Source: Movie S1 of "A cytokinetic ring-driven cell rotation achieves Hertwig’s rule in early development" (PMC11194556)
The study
The authors ask how dividing cells in early embryos set the direction of division relative to cell shape. They use C. elegans embryos inside their eggshell, mounted under different degrees of compression, and also mouse zygotes.

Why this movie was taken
It shows division of AB, the anterior cell of the two-cell C. elegans embryo, in an uncompressed embryo, so that AB has no clear long axis in the dorsoventral-left-right (DV-LR) plane. GFP::tubulin (cyan in the merge, black in the inverted panels) labels microtubules, including the mitotic spindle; Lifeact::mKate2 (magenta) labels F-actin and the cell cortex. Left panels: DV-LR plane. Right panels: anteroposterior-dorsoventral (AP-DV) plane. Top: tubulin alone, inverted; bottom: merge. Anterior is not labelled in the frames but appears to be left in the AP-DV panels. Spinning-disc maximum projections of 30 µm stacks (1 µm steps); the left views are interpolated along z, so are less sharp. Clock in mm:ss, 00:00 to 07:28, 41 frames, about 11 s apart. Scale bar 10 µm.

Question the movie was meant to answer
How do the spindle and actin cortex of the AB cell behave during division when the embryo is not compressed?

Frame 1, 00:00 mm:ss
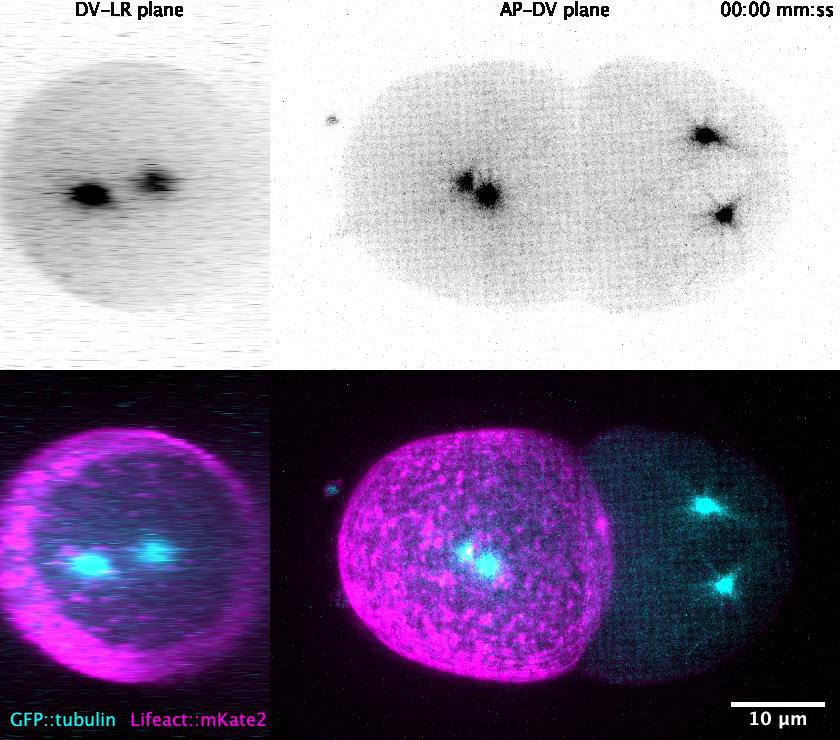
The system is the two-cell C. elegans embryo. AB, the larger anterior cell, divides before its sister P1. Two centrosomes organise AB's spindle, and astral microtubules link the poles to an actomyosin cortex that later builds the contractile ring. The spindle normally lies across the anteroposterior axis, so its remaining freedom is its angle within the DV-LR plane. Compression gives AB a long axis in that plane. Here, without compression, its outline is nearly round, so shape offers little guidance, and the movie tests how spindle and cortex behave without that cue.

AB is entering mitosis, probably late prophase or prometaphase. GFP::tubulin marks two compact poles roughly 7 µm apart in the DV-LR view but nearly overlapping in the AP-DV view, so the pole axis already lies mostly across the AP axis, pointing largely along the viewing direction. No furrow is visible. Lifeact shows a patchy actin cortex over AB; its weaker far side may reflect imaging depth. P1 appears earlier in the cycle, its two centrosomes flanking a clearer area that is probably the nucleus, not yet aligned along the AP axis. P1's near-lack of Lifeact signal probably reflects labelling or display, since P1 is known to have cortical actin.

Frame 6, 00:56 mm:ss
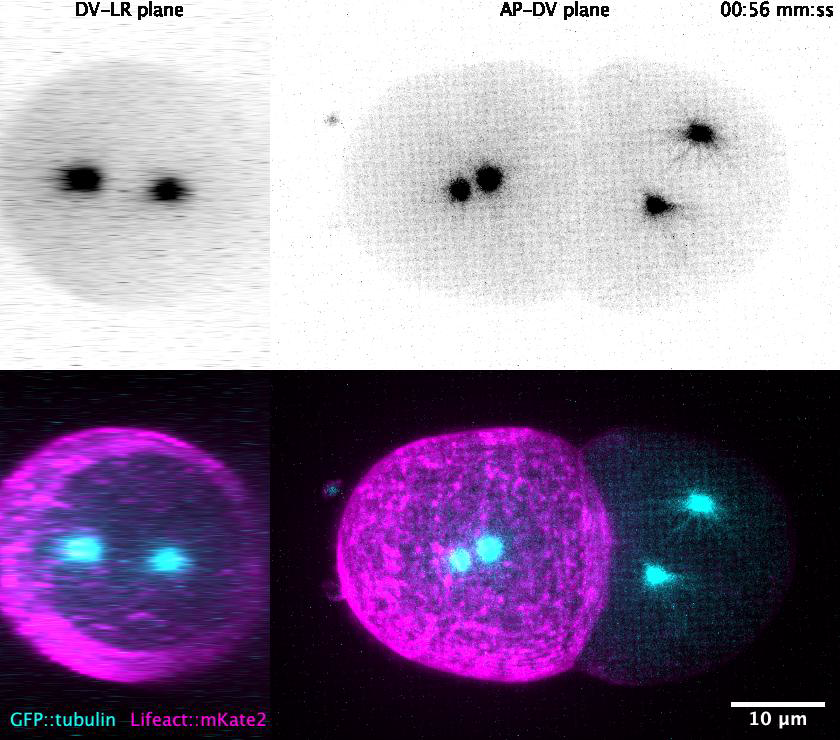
AB is probably still in late prophase, placing its centrosomes before a spindle forms, and their axis is free to turn. The centrosomes move apart from about 7 to 9.5 µm and become rounder and more distinct, with little tubulin between them. The pole-to-pole line also swings steadily by roughly 20° in the DV-LR plane, reversing which pole sits higher along DV. AB's cortex moves with it: actin patches on the near side drift together by about 2 µm along DV, mostly in the first 30–45 s, in the same direction as the near pole, while the cell outline stays put. AB's surface, and perhaps the whole cell, is therefore turning about the AP axis. A 2 µm drift corresponds to only about 9° at AB's radius, so unequal astral pulling probably adds to the swing. The axis tilts slightly further toward AP but remains mostly across it. No furrow is visible.

P1 has begun rotating its centrosome pair toward the AP axis, by about 45° in this view. One centrosome moves toward the AB–P1 contact, accelerating after about 30 s, while the other barely shifts. In earlier work this rotation depends on dynein pulling astral microtubules from that contact, so probably the same operates here.

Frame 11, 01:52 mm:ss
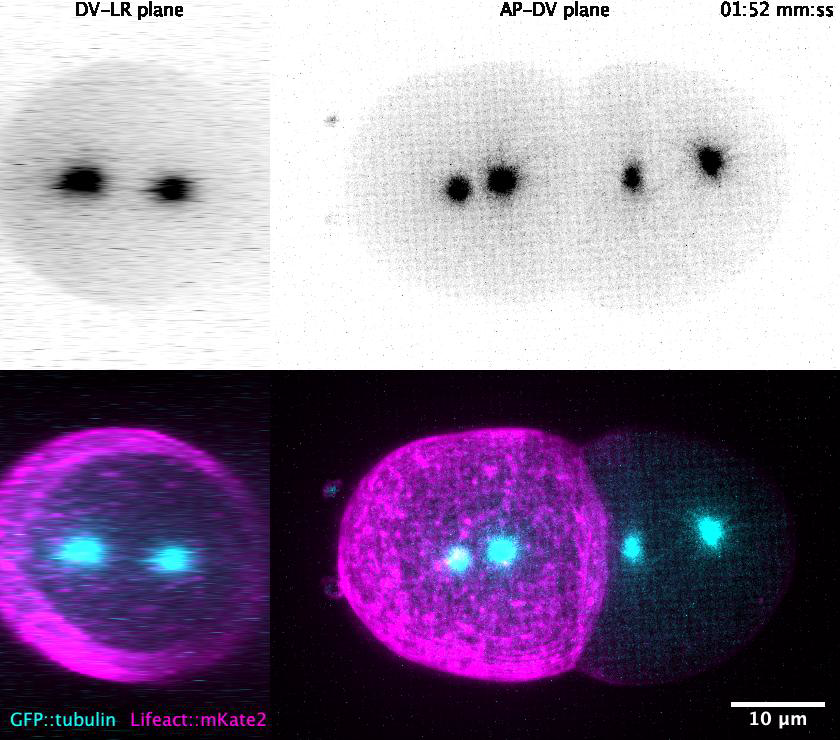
P1 nearly completes its rotation, while AB's axis holds its angle in the DV-LR plane. P1's centrosome pair turns from about 60° to within roughly 10–15° of the AP axis, with spacing steady near 9 µm, so the pair turns without elongating. Both centrosomes now move: the anterior one comes to within about 3 µm of the AB contact while the posterior one swings the opposite way. This fits torque on the whole nucleus-centrosome complex, probably from dynein at the contact. The anterior centrosome also becomes smaller and narrower along AP, perhaps through uneven pulling or a change in depth.

In AB, the earlier DV-LR swing has stalled, changing only a couple of degrees, and the drift of its cortical actin along DV has stopped too. Both motions ending together supports a link between them, though it does not prove one. The poles still separate, from about 9.5 to nearly 11 µm and mainly along AP, tilting the axis perhaps 5–10° further toward it. Little tubulin lies between them, so AB is probably still in late prophase with its nucleus holding the poles apart. Its cortical actin remains patchy, with no band or furrow yet.

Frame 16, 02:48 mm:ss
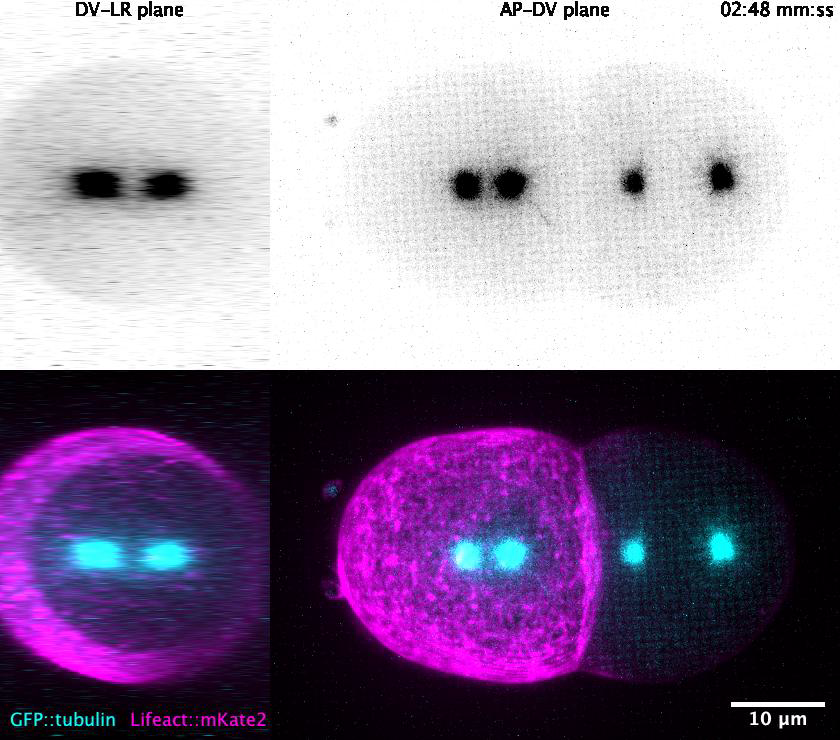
AB's poles reverse course and draw together, probably because the nuclear envelope has broken down and microtubules now capture chromosomes. In the DV-LR view, pole spacing falls from about 9.5 to 7 µm by 02:25, then plateaus, while AP separation stays near 4.5 µm, so the pole pair truly shortens, by more than 2 µm. Tubulin between the poles, scarce until 01:52, rises roughly twofold or more as they approach, as expected when spindle fibres fill the former nucleus; with no envelope or chromosome marker, both breakdown and metaphase remain inferences. Tubulin also accumulates at AB's poles, especially the smaller anterior one, consistent with centrosome maturation. The DV-LR axis wobbles a few degrees and ends nearly along LR.

P1 finishes aligning: its centrosome pair moves from about 12° to within 3° of the AP axis, mostly by 02:25, while the anterior centrosome stays near the AB contact. AB's actin remains patchy and its cortex does not drift, and no furrow is visible.

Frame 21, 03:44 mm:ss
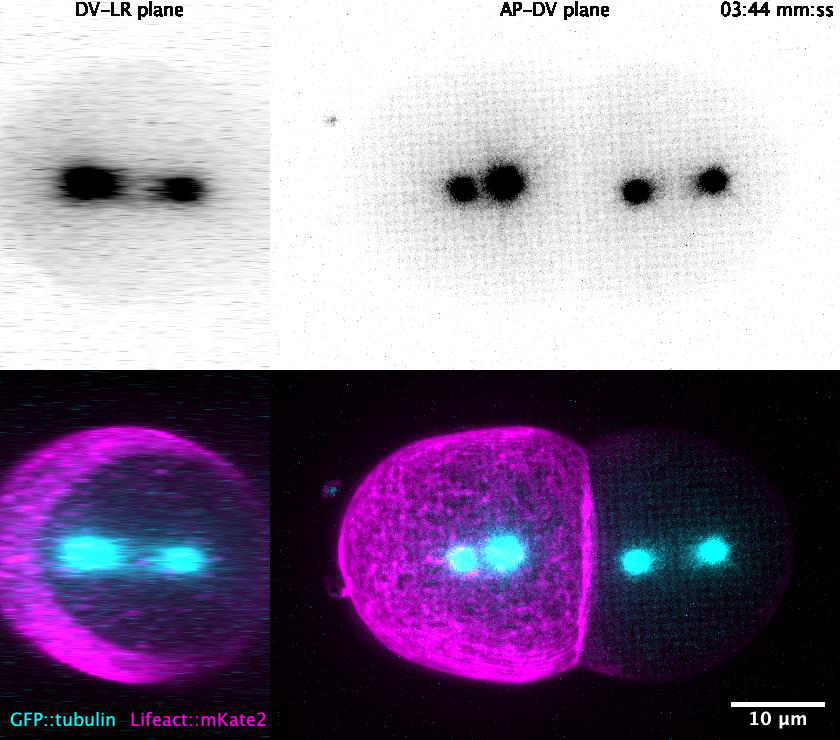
AB's spindle is lengthening and has probably reached the metaphase–anaphase transition. Its true pole-to-pole distance grows gradually, from about 8.5 to 10.5 µm. The sharper jump in the DV-LR view after 03:10, from below 8 to nearly 10 µm, comes partly from the axis tipping back across AP: AP separation drops from about 5.3 to 3.6 µm by 03:32, then recovers to about 4.4. Chromosome separation cannot be seen. At the same step the spindle tips by roughly 13° in the DV-LR plane, mainly because the posterior pole shifts along DV, then partly returns. AB's cortex hardly moves during this tip, so unbalanced astral pulling explains it better than rotation of the cell. The posterior pole also enlarges, consistent with growing asters, although lying nearer the objective may exaggerate it.

AB's actin foci give way to a finer meshwork, and from 03:32 the near-side cortex starts to slide along DV, by about 0.6 µm in 11 s. The contact with P1 also straightens, so the balance of cortical tension may be changing, but no furrow is visible.

P1's poles hold near 9.3 µm until 03:21, then close to about 8 µm. This repeats AB's earlier shortening roughly 80 s later, so P1's nuclear envelope has probably broken down. Its axis tilts only a few degrees.

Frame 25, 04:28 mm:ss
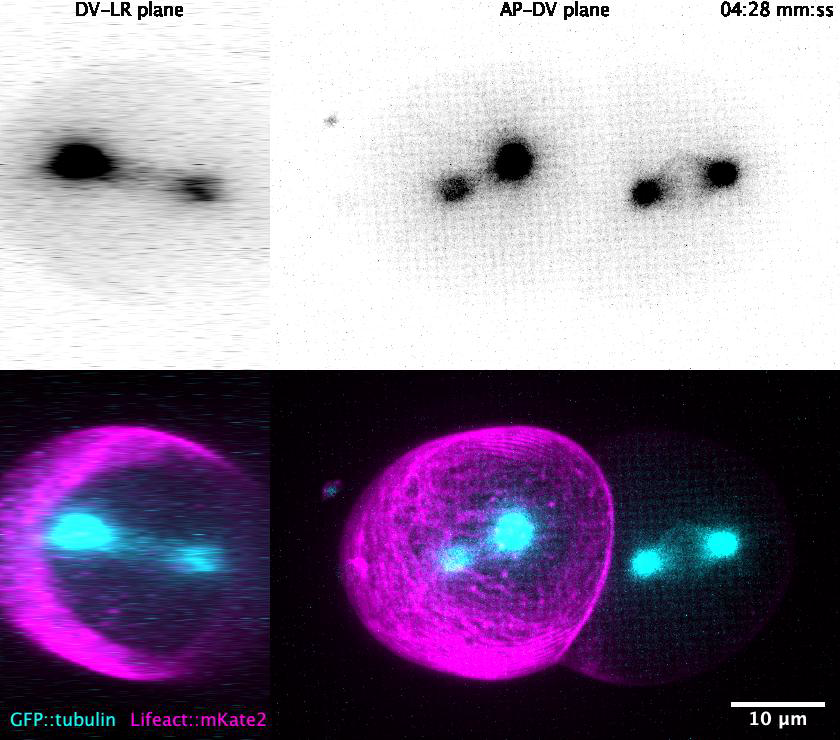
AB's spindle is elongating strongly, supporting anaphase, and its whole near-side cortex rotates as it does so. Its poles separate from about 10 to 12.5 µm in the DV-LR view, with faint microtubules between them. After staying nearly level until 03:55, the axis tilts by about 15° in the DV-LR plane, mostly by 04:17, as the posterior pole climbs along DV. Cortical actin slides the same way, speeding up to about 1.6 µm in 11 s and covering roughly 4 µm, with the anterior and posterior halves moving together. An actin-rich spot at the anterior tip, probably where the polar body sits, travels with it, while the outline of the flank stays put. This is rotation of AB's cortex about the AP axis, as earlier work reports just before this division [PMC6803361]; it probably carries the spindle, although unequal astral pulling could contribute. The anterior pole fades and fragments, perhaps as its centrosome disassembles, though depth may exaggerate this.

AB also rounds up and bulges obliquely into P1, suggesting rising cortical tension and pressure. Its surface actin changes from foci to filaments aligned roughly along AP; the evenly spaced streaks at the margins stay still and are probably section edges. No furrow is clear.

P1's spindle shortens to about 7 µm, then lengthens past 8 µm by 04:28 as arched fibres appear between its poles; this could be late assembly or early anaphase.

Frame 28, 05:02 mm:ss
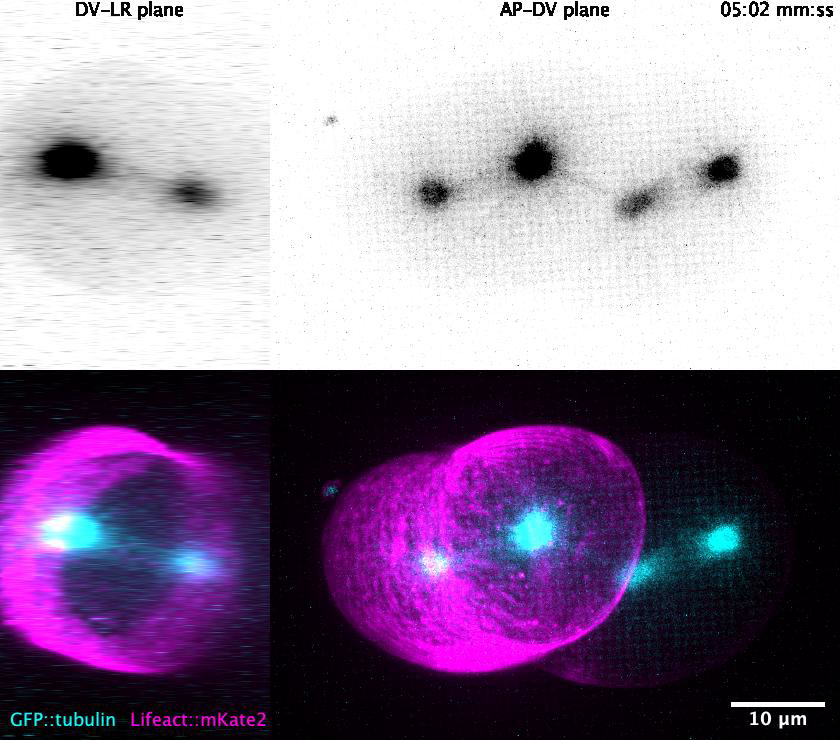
AB has entered cytokinesis: an actin-rich furrow is now visible and anaphase elongation continues. Its poles separate steadily along AP, from about 6 to 10.5 µm, while the DV-LR view lengthens only slightly. The spindle therefore skews toward AP but holds its DV-LR angle near 14°. The anterior pole becomes compact again, so its earlier fragmentation was not lasting disassembly.

A notch appears on one DV margin by 04:51 and deepens by 05:02; the opposite margin stays smooth, so ingression is one-sided in this view. Cortical motion has changed direction: the slide along DV slows, and surface actin anterior to the notch now streams posteriorly, toward the equator, at roughly 1–1.8 µm per 11 s. By 05:02 the posterior surface begins to move the opposite way. The anterior actin patch rides this stream, moving about 4 µm inward as the anterior margin expands. Such converging flow would feed and align actin for the contractile ring, and arcs of Lifeact gather beside the notch; tilting of the whole cell probably adds to the anterior movement. AB's future posterior daughter bulges over P1, helping skew the axis or resulting from it.

P1's spindle grows from about 8 to 9.5 µm, supporting anaphase. Its anterior centrosome dims and elongates, perhaps through pulling, disassembly or the overlying AB bulge.

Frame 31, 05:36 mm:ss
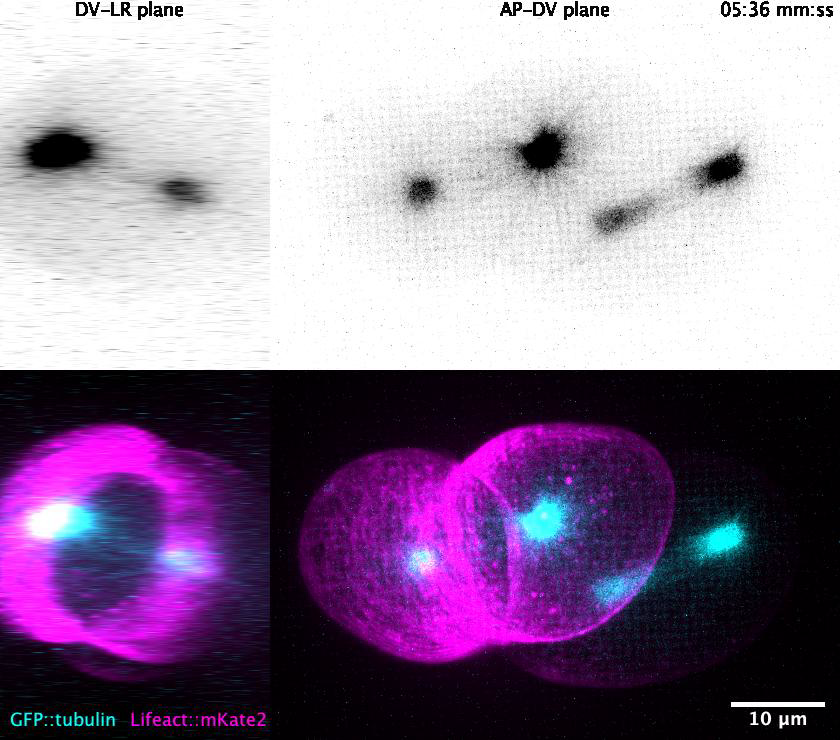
AB's contractile ring is closing further while its spindle keeps skewing toward the AP axis. The first furrow deepens, and a second indentation appears on the opposite DV margin by 05:36, so ingression that began one-sided now cuts from both sides. Lifeact marks two facing arcs between the daughters, probably an open ring seen obliquely, though overlapping daughter margins could add to them. Surface actin of both daughters converges on this band, the anterior surface moving posteriorly and the posterior surface anteriorly by roughly 0.3–1 µm per 11 s, so ring-directed flow brightens it; local assembly could add to this. The band itself slides about 1 µm per 11 s along DV, with the anterior daughter's surface following more slowly and the posterior one hardly moving until the end.

AB's AP pole separation grows from about 10.5 to 13 µm while LR spacing barely changes; DV-LR tilt rises only a few degrees. The daughters spread along AP and the posterior one slides over P1, so contact or cortical flow may be reorienting the division.

P1's spindle lengthens from about 9.5 to 12.5 µm, supporting anaphase, and it rocks: its diffuse anterior pole and its posterior pole swing in opposite directions along DV, each by about 1–3 µm between frames, so its axis swings between roughly 10° and 25° off AP. Opposing astral pulls could cause this.

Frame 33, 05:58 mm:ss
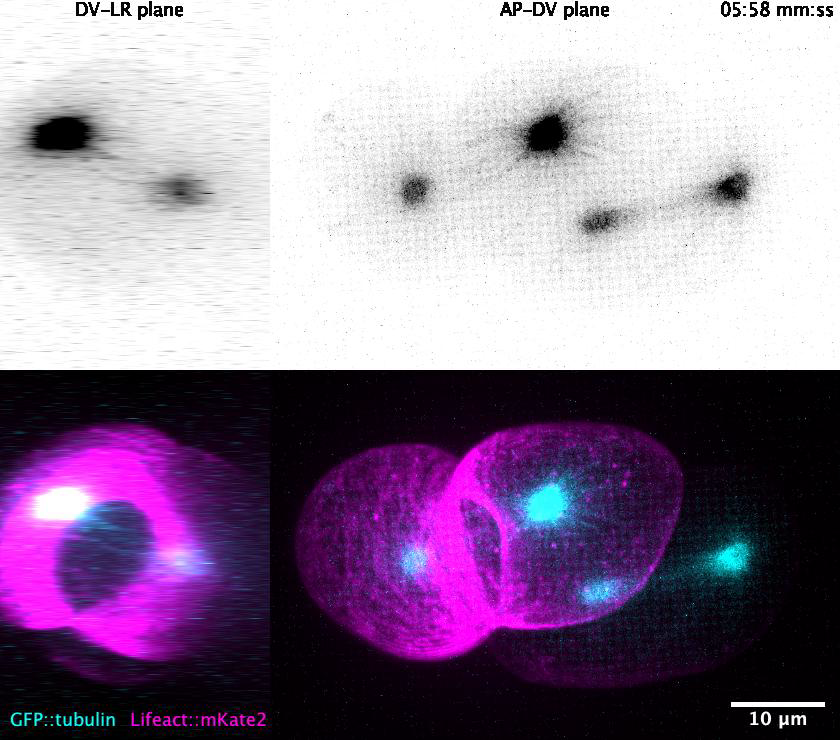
AB's contractile ring is closing as a continuous loop, which confirms the open ring inferred earlier from two facing arcs. In the DV-LR view, the gap inside the Lifeact band shrinks from about 11.5 × 15 to 10 × 11.5 µm. The DV margin that furrowed first advances most, nearly 3 µm, the far LR side next, and the DV side facing P1 and the near side least. In earlier work AB's ring closes off-centre only when AB touches P1, because adhesion holds back ring-directed flow on the lagging side [PMC10709429]; that probably applies here too. The anterior daughter's surface keeps moving toward the ring by about 0.7 µm per 11 s, and its fine Lifeact arcs run roughly parallel to the ring, fitting compression of the arriving cortex.

AB's axis turns again, by roughly 8° in the DV-LR plane. Its posterior pole moves almost 2 µm along DV while the anterior one holds its level, and AP separation reaches about 14 µm. Chiral cortical flow or sliding over P1 could drive this late skew.

P1's spindle lengthens to about 14.5 µm. Its posterior pole swings almost 3 µm along DV by 05:47, then slightly back, so the spindle is still rocking.

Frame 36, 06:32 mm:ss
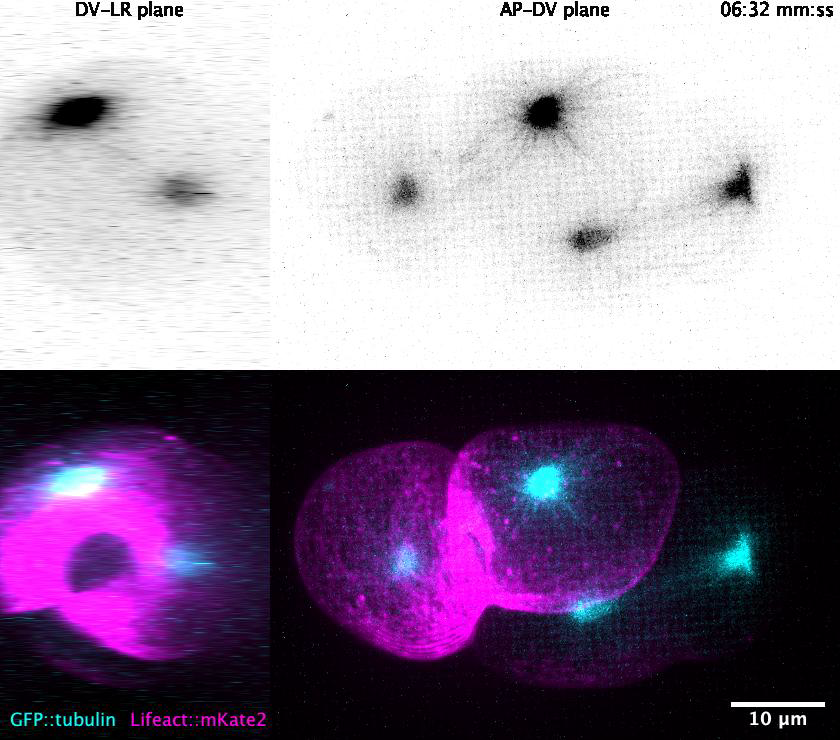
AB is well into ring closure, and its division axis is still turning. In the DV-LR view, the opening inside the Lifeact ring shrinks from about 10 × 11.5 to 7 × 6 µm. It remains eccentric: the DV margin that furrowed first advances about 3.5 µm, while the other edges move 1–2 µm. Faint microtubules run from the posterior pole toward the ring, probably crossing it.

AB's axis rotates by another 12° or so, to about 37° in the DV-LR plane, with slight slowing. The posterior pole moves both along DV and toward the midline, while the anterior one holds its DV level and AP separation grows only slightly. The posterior daughter's near surface drifts about 1 µm along DV with its pole, whereas the anterior daughter's surface moves only toward the ring, so the two halves turn unequally. In earlier work uncompressed AB cells skew by about 32° in this plane, attributed to counter-rotating chiral cortical flow acting with unequal friction [PMC7394549]. The unequal turning here fits that, but clear opposite rotation is not seen, and sliding of the daughter over P1 remains possible.

P1's spindle lengthens from about 14.5 to 17 µm. Its posterior centrosome dips, swings back and flattens along DV into a triangle, consistent with strong cortical pulling in late anaphase, as known from the one-cell embryo.

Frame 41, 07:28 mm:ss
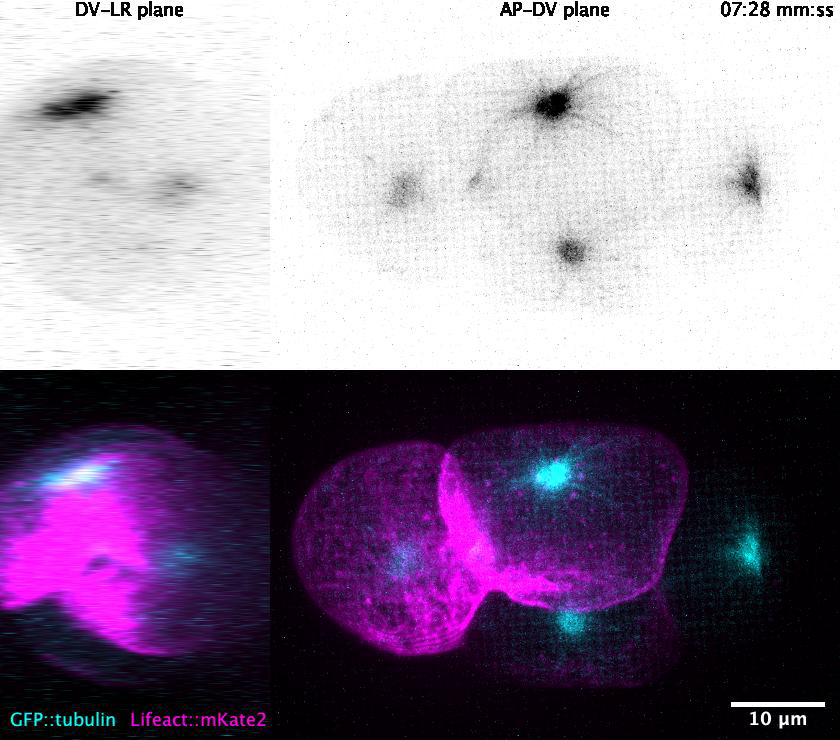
AB is finishing cytokinesis, and its division axis has almost settled. The opening in the Lifeact ring shrinks from about 7 × 6.5 µm to a slit roughly 3 × 1 µm, quickly until about 06:54 and then more slowly. GFP::tubulin gathers into a spot between the poles, near the remaining opening, so the ring is probably packing spindle-midzone microtubules into an early midbody. The axis turns only 2–3° more, to nearly 40° in the DV-LR plane, so most skewing accompanied furrowing. This timing fits chiral flow or daughter sliding, but does not separate them. AB's posterior centrosome flattens obliquely to the spindle, suggesting late cortical pulling, and actin bundles extend from the ring along its daughter's contact with P1's anterior half.

P1's poles separate from about 17 to 20 µm. A faint Lifeact outline curves inward between them, so P1 has probably begun furrowing into EMS and P2. Its anterior centrosome rounds up, suggesting the pull stretching it has eased.

